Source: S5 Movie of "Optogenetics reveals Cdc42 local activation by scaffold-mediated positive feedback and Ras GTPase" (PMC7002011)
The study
The authors use genetics and light-controlled protein recruitment in the rod-shaped fission yeast Schizosaccharomyces pombe to ask how the small GTPase Cdc42, which directs polarized growth, is activated locally.

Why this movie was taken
It tests an artificial link between Scd1, an activator (GEF) of Cdc42, and Pak1, a kinase that is a Cdc42 effector. Scd1 carries 3GFP and Pak1 carries a GFP-binding protein (GBP) plus mCherry, so the two are forced to bind each other. The cells are triple mutants lacking the scaffold Scd2, the GTPase Ras1 and the second Cdc42 activator Gef1. Three panels show the same field: Scd1-3GFP (green, left), Pak1-GBP-mCherry (magenta, middle) and the merge (right), where overlap looks white. Live fluorescence imaging, apparently by spinning disk confocal; the printed clock runs from 00:00 to 01:45 h:min over 36 frames, about 3 min apart if evenly spaced. Scale bar 2 µm according to the caption.

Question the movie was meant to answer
Where are the linked Scd1 and Pak1 found in these mutant cells over time, and how and where do the cells grow?

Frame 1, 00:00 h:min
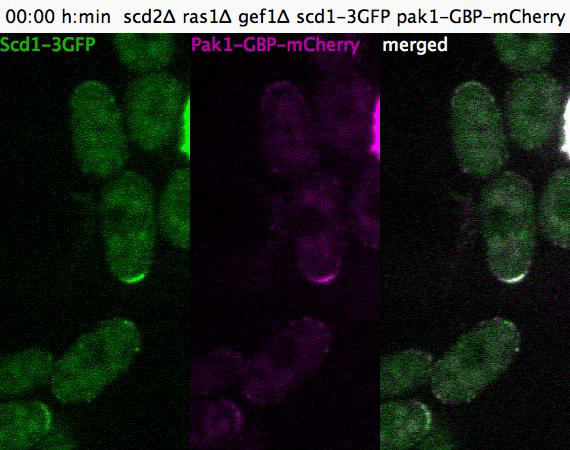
In fission yeast, growth is directed to the cell poles by Cdc42, which is switched on by the GEFs Scd1 and Gef1. Cdc42-GTP binds effectors such as the kinase Pak1, and downstream actin cables and exocytosis deliver membrane and wall-building enzymes to the pole. In wild-type cells, the scaffold Scd2 is known to bridge Scd1 to Pak1, so active Cdc42 can recruit more of its own activator, while Ras1 helps recruit and promote Scd1. These cells lack both of those inputs and Gef1 too, leaving Scd1 as the main known GEF for growth. The GFP–GBP bond replaces the missing bridge, testing whether coupling a GEF to an effector is enough to build a polarity zone.

At the start, the complex is already polarized in some cells. The central cell concentrates Scd1 and Pak1 in the same sharp crescent at one pole, with no comparable patch at the other, and a cell at the lower left carries a weaker polar crescent. Others show only a faint rim or small cortical dots over a diffuse cytoplasmic pool, so the zones are unequal between cells. The cells are stubby but recognizably rod-shaped, consistent with previous polarized growth; whether these crescents mark current growth needs later frames.

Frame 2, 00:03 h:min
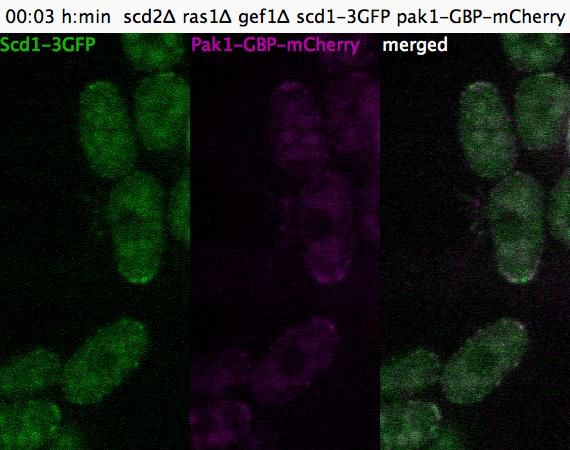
The polarity zone of the central cell proves short-lived: within about 3 min, Scd1 and Pak1 together fall from a strong polar crescent to a weak residue at the same pole. The paired loss fits the two proteins leaving as one linked complex. The opposite pole gains no comparable patch, so the complex probably returned to the cytoplasm rather than relocating there. In wild-type cells, Cdc42 zones also rise and fall within minutes, as positive feedback is countered by delayed inhibition in which Pak1 is implicated. Similar turnover could act here without Scd2 or Ras1, but one drop cannot show an oscillation, and a small focus shift could exaggerate it.

Other cells do not change in step. The upper cell keeps a faint cap at its outer pole, perhaps slightly stronger, and the lower-left cell keeps its weak crescent. No tip extension is measurable yet, so the link between these zones and growth remains open.

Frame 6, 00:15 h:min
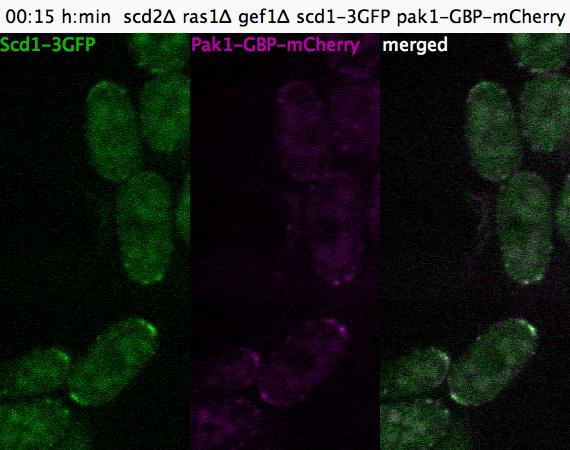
The linked complex now builds new polarity zones, and one cell does so at both ends. In the oblique cell below the central one, Scd1 and Pak1 go from faint cortical dots at the outer pole to a thin cap by 00:12 and a bright patch by 00:15, when the opposite pole also carries a distinct patch. Joint accumulation at the cortex fits the restored feedback: Cdc42-GTP captures Pak1, which brings Scd1 to activate more Cdc42, although Cdc42 activity is not imaged here. One pole has not depleted the other so far. That is notable because cells lacking Gef1 are known to grow mostly from one end, but a focus shift could sharpen both patches.

The neighbour to its left forms a cap by 00:09 and holds it, while the cell below that one loses its crescent. The central cell never rebuilds its initial crescent, keeping only small, changing dots at that pole. Zones therefore appear and fade independently in each cell, with no clear elongation yet.

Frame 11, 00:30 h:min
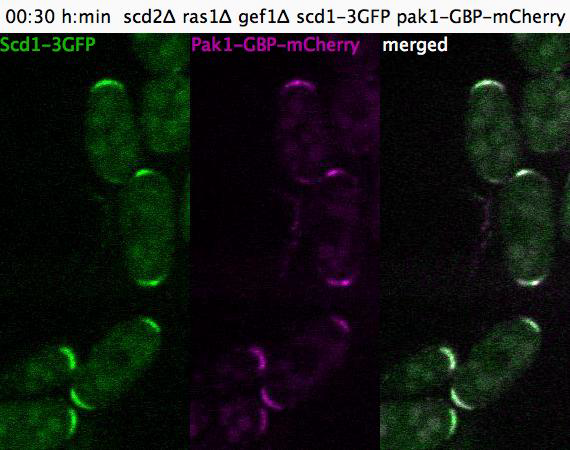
The linked complex now assembles broad polar zones in most of the cells whose poles are visible, often at both ends. The central cell rebuilds the pole it had lost: scattered dots merge into a crescent by 00:24, and a second crescent appears at the opposite pole by 00:30 without emptying the first. The upper cell caps its outer pole from 00:21, and the lowest-left cell regains its crescent by 00:27–00:30. Scd1 and Pak1 rise together at each site, as expected if captured Pak1 brings in Scd1 to make more Cdc42-GTP, amplifying small seeds. The loss at 00:03 was therefore reversible.

The oblique cell's inner pole peaks around 00:24–00:27 and weakens by 00:30 while its outer pole persists. That staggered timing argues against focus drift alone and suggests turnover or competition for a limited pool. Zones stay at the cell ends, so pole-marking cues probably still guide them without Scd2, Ras1 or Gef1. The cells have begun to lengthen: since the start the upper cell has gained about 10% and the central cell about 5% with no gain in width. Because the cells also shift against each other, and the upper cell's newly capped outer tip has hardly moved, this early gain cannot yet be tied to particular zones.

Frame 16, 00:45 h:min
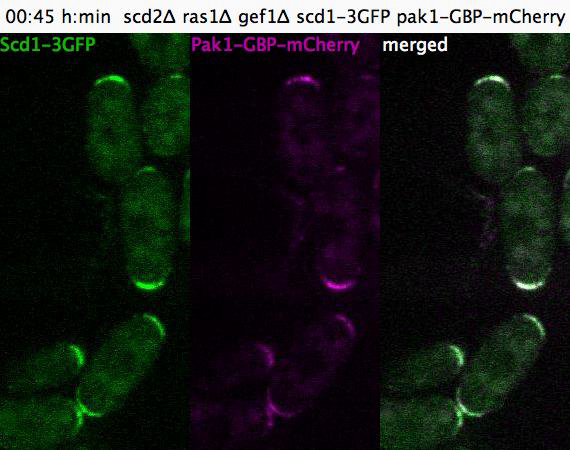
Growth can now be tied to individual zones: tips that carry the linked complex move outward. The central cell lengthens by about 5% in this interval, advancing at both poles by similar amounts, although the pole beside the upper cell had stayed nearly still before its crescent formed. The upper cell's outer tip, also almost stationary until its cap was built, now edges outward, and the left neighbour's tip advances toward the oblique cell, though some of that displacement could be cells pushing on one another. This fits Cdc42-driven delivery of membrane and wall enzymes beneath Scd1–Pak1 zones, and the central cell grows from two ends at once without Gef1, which normally helps start growth at the second end (PMC8228308).

The central cell's two zones then become unequal. The pole facing the oblique cell builds a broad, bright cap, while the one beside the upper cell dims through 00:42–00:45 to a faint rim. The opposite trends suggest competition for a shared pool of complex, although local inhibition could also explain the loss. In the oblique cell, the arc at the pole touching its neighbours thins away from the contact, while the other zone spreads around its tip. Zones weaken and spread but stay polar, giving tip growth rather than rounding.

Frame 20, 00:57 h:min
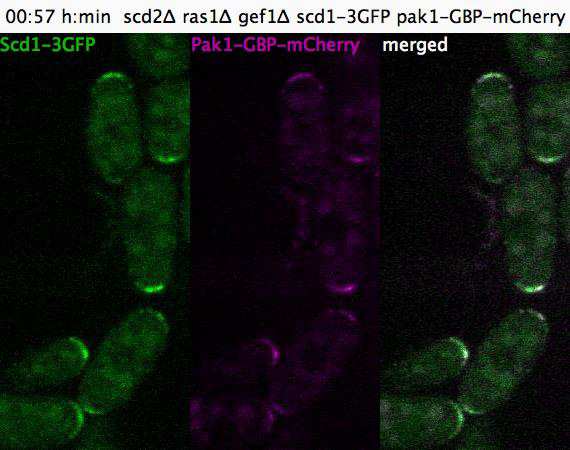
The linked complex remakes a polarity zone at a new end in the upper-right cell. Its outer pole held a small patch at 00:45 that is gone by 00:57, while the opposite pole gains cortical dots at 00:48, a thin arc at 00:51 and a clear Scd1–Pak1 crescent by 00:54–00:57. This new zone rises as others dim, so neither bleaching nor field-wide focus drift explains it. It probably reflects local positive feedback growing from small seeds, with the poles sharing a limited pool.

Elsewhere zones are being trimmed. The central cell's cap narrows and becomes brighter on one side of the tip, with nothing rebuilt at the other pole. The upper cell's cap thins into a dotted arc, and the oblique cell's outer cap fades after 00:48. Its inner contact zone brightens around 00:51 and then weakens, although the adjoining cell contributes there. The upper and central cells each lengthen by another 4% or so, and the left neighbour, which keeps its cap, edges forward. The oblique cell's outer tip also moves on while its cap dims; wall delivery may outlast a brief dip in GEF, or growth at the inner pole, pinned against neighbours, may push the whole cell outward.

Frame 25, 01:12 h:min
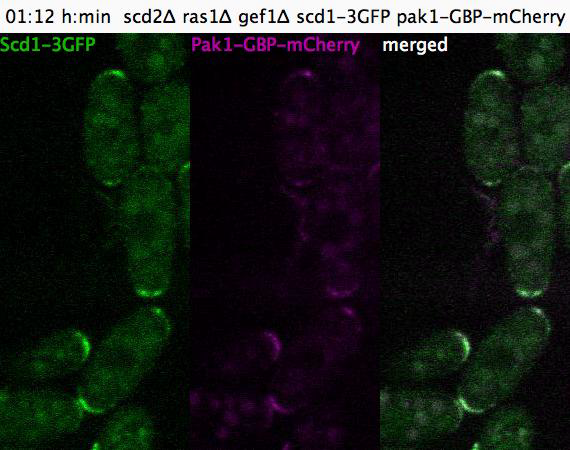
The linked complex keeps cycling on and off at the poles while the cells continue to lengthen. The central cell's cap dims from about 01:03 to 01:09, then partly recovers at the same tip by 01:12, and that tip has advanced slightly toward the oblique cell. The left neighbour holds its cap and also edges forward. The upper cell keeps its outer cap and adds a small arc at its inner pole by 01:12, having lengthened by roughly 5%, so a second zone can form without extinguishing the first.

The upper-right cell's new crescent fades after 01:00 as that end meets the cells beyond it. The faint line then seen at the contact cannot be assigned to one cell, although a neighbour at the edge bears an arc by 01:12. The lower-left cell loses its crescent while the adjoining pole of the oblique cell strengthens, and the oblique cell's outer pole regains a patch at 01:12. Such independent timing favours local activation and turnover within each cell, probably through Cdc42–Pak1–Scd1 feedback.

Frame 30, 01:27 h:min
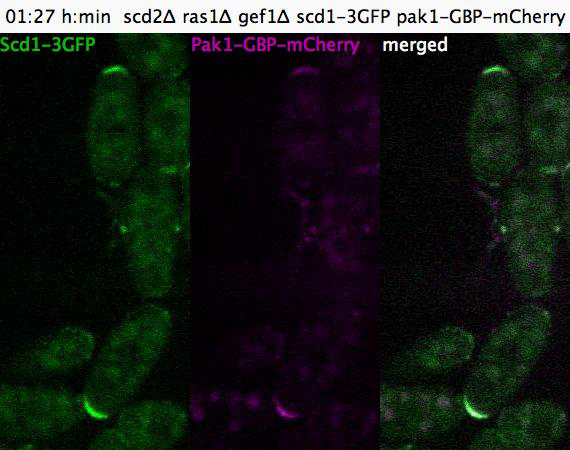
The central cell appears to switch from tip growth to preparing for division. Its cap shrinks to one side of the tip by 01:15, breaks into faint dots by 01:18–01:21 and is gone by 01:24, with no clear further advance. Scd1 then gathers at a cortical spot halfway along one side at 01:24 and in an opposing pair by 01:27, with weaker Pak1 signal there. Two facing mid-cell spots are what an optical section through a ring would show. In fission yeast, Cdc42 regulators are known to leave the tips in mitosis and join the division site, so the forced link probably still allows this cell-cycle redirection; no nuclear marker or septum confirms it.

Other cells remain polarized. The oblique cell consolidates a bright Scd1–Pak1 crescent at its inner pole as its outer zone fades, and the upper cell's outer cap strengthens and edges outward while its inner arc shrinks, consistent with competition between poles. The left neighbour loses its long-lived cap by 01:27; whether this is turnover or mitotic entry is unclear.

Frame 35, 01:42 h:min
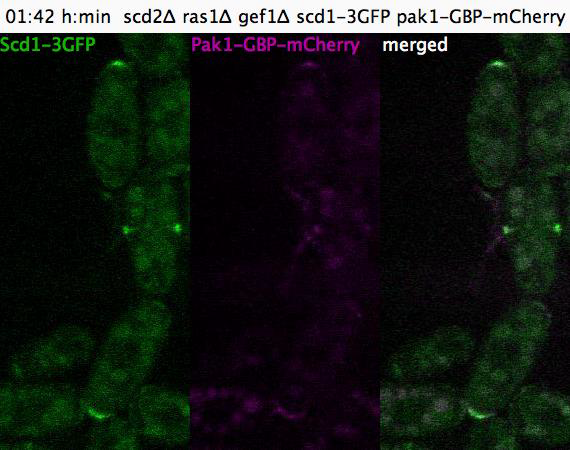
The central cell keeps its Scd1 committed to mid-cell, which strengthens the reading of a division site. The two facing cortical spots persist and brighten through 01:42 while both tips stay bare. Polar zones in this movie usually changed within minutes, so this stability suggests a different anchor, probably the cytokinetic ring. The spots barely move closer and no septum is visible, so constriction has not clearly begun. Pak1 stays faint there, and mCherry-channel strands outside the cell obscure it on one flank.

The left neighbour does not rebuild its lost cap beyond a brief dot at 01:30. A short Scd1 bar appears farther back along the cell at 01:39 and is weaker by 01:42. This could be an early division site, but its far end is too dim to be sure.

The upper cell still grows by its tip: its outer pole advances slightly and tapers as the cap narrows. The oblique cell's inner crescent shrinks too, without its outer pole regaining a zone. Some bleaching may contribute, but the brightening mid-cell spots argue against bleaching alone.

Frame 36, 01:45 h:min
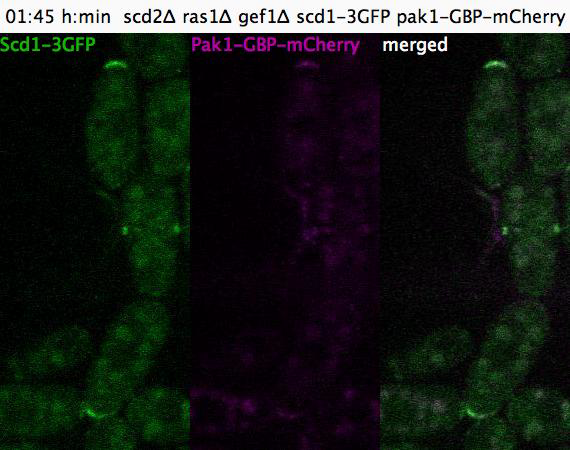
The upper cell widens its growth zone again: within 3 min Scd1 spreads from a small, off-centre patch to a cap roughly 40% broader across the outer tip, about as wide as before it shrank. Pak1 spreads with it without becoming brighter. The narrowing seen at 01:42 was therefore a fluctuation, not a lasting shutdown. Meanwhile the oblique cell's inner crescent thins and weakens, so the poles of different cells still change independently.

The central cell keeps its paired mid-cell Scd1 spots at nearly the same separation and its tips bare. The spots are dimmer, perhaps from focus, and show no constriction after about 18 min as a pair; loss of Gef1, which normally promotes timely ring constriction (PMC8228308), could contribute. The left neighbour's bar is no longer evident, leaving its possible division site unsupported.

Across the movie, linked Scd1–Pak1 formed recurring polar zones, and several cells extended as rods without Scd2, Ras1 or Gef1. In a companion movie of this study, cells lacking Scd2 and Ras1 but keeping Gef1, with no link, are rounded. This supports GEF–effector coupling as sufficient for polarized growth here, although without an unlinked triple mutant this movie alone cannot prove it.

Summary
In fission yeast, Cdc42-GTP marks a pole for growth and captures effectors such as Pak1. Here Pak1 is bound directly to the GEF Scd1, so captured Pak1 can bring in more activator without Scd2, Ras1 or Gef1. The linked complex formed zones that appeared, faded and returned at cell poles, differently in each cell. The central cell lost its crescent by 00:03, regained it by 00:24 and held zones at both poles at 00:30. The oblique cell was bipolar at 00:15. Such cycles fit local positive feedback opposed by turnover and competition for a limited pool, though Cdc42 activity was not imaged.

Cells lengthened as rods. From 00:00 to 01:45 the upper cell grew by about a third and the oblique cell by about a quarter; the central cell gained just under a fifth by 01:15. Lengthening was measurable by 00:30, and from then most of the upper cell's gain came at its outer tip, which had hardly moved before its cap formed. The central cell lost its last cap by 01:24 and held paired mid-cell Scd1 spots from 01:27 to the end, probably a division site that had not visibly constricted.

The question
Linked Scd1 and Pak1 are found together mainly at cell poles, as dots, arcs or crescents, and cells grow there as rods. Co-enrichment is clear at 00:00, 00:15 and 00:57; comparing the upper cell's outer tip at 00:30, 00:57, 01:27 and 01:45 shows growth at the capped pole. Scd1 also reaches mid-cell in one cell (01:27–01:45), where Pak1 is weak.

The movie answers where the proteins are and where cells grow clearly for a few cells, and whether the link causes this only partly. In the study's S1 movie, scd2Δ ras1Δ cells with Gef1 but no link are rounded, which favours the link as the cause of rod shape. There is still no unlinked triple mutant and no Cdc42-GTP reporter here, and the mCherry signal weakens late.

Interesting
First, the upper cell's outer tip narrows by roughly 15% as it grows, and its cap is compact at 01:45. The linked zone may set a smaller tip diameter than the one that built the body. The central cell was tapered from the start, so this rests on one cell; measure cap and tip width in many cells, with a cell-wall stain.

Second, the central cell advanced at both tips while both carried crescents (about 00:27–00:48), although gef1Δ cells are known to fail to start growth at the new end (PMC8228308). The link may relax competition between poles. Fairly sure both tips moved, unsure how general this is; three-dimensional imaging with a Cdc42-GTP reporter and varied linker levels would test it.

Third, Gef1 normally reaches the cytokinetic ring before Scd1 and helps bring Scd1 there through Scd2 (PMC8228308), yet Scd1 reached mid-cell here without either. Its Pak1 signal relative to Scd1 was about half that of the upper cell's cap at the same times. Some Scd1 may be unbound or brought by another route, though faint Pak1 in small spots is easily under-read; low confidence. Image fresh cells with a ring marker and a brighter Pak1 tag, with and without the link.

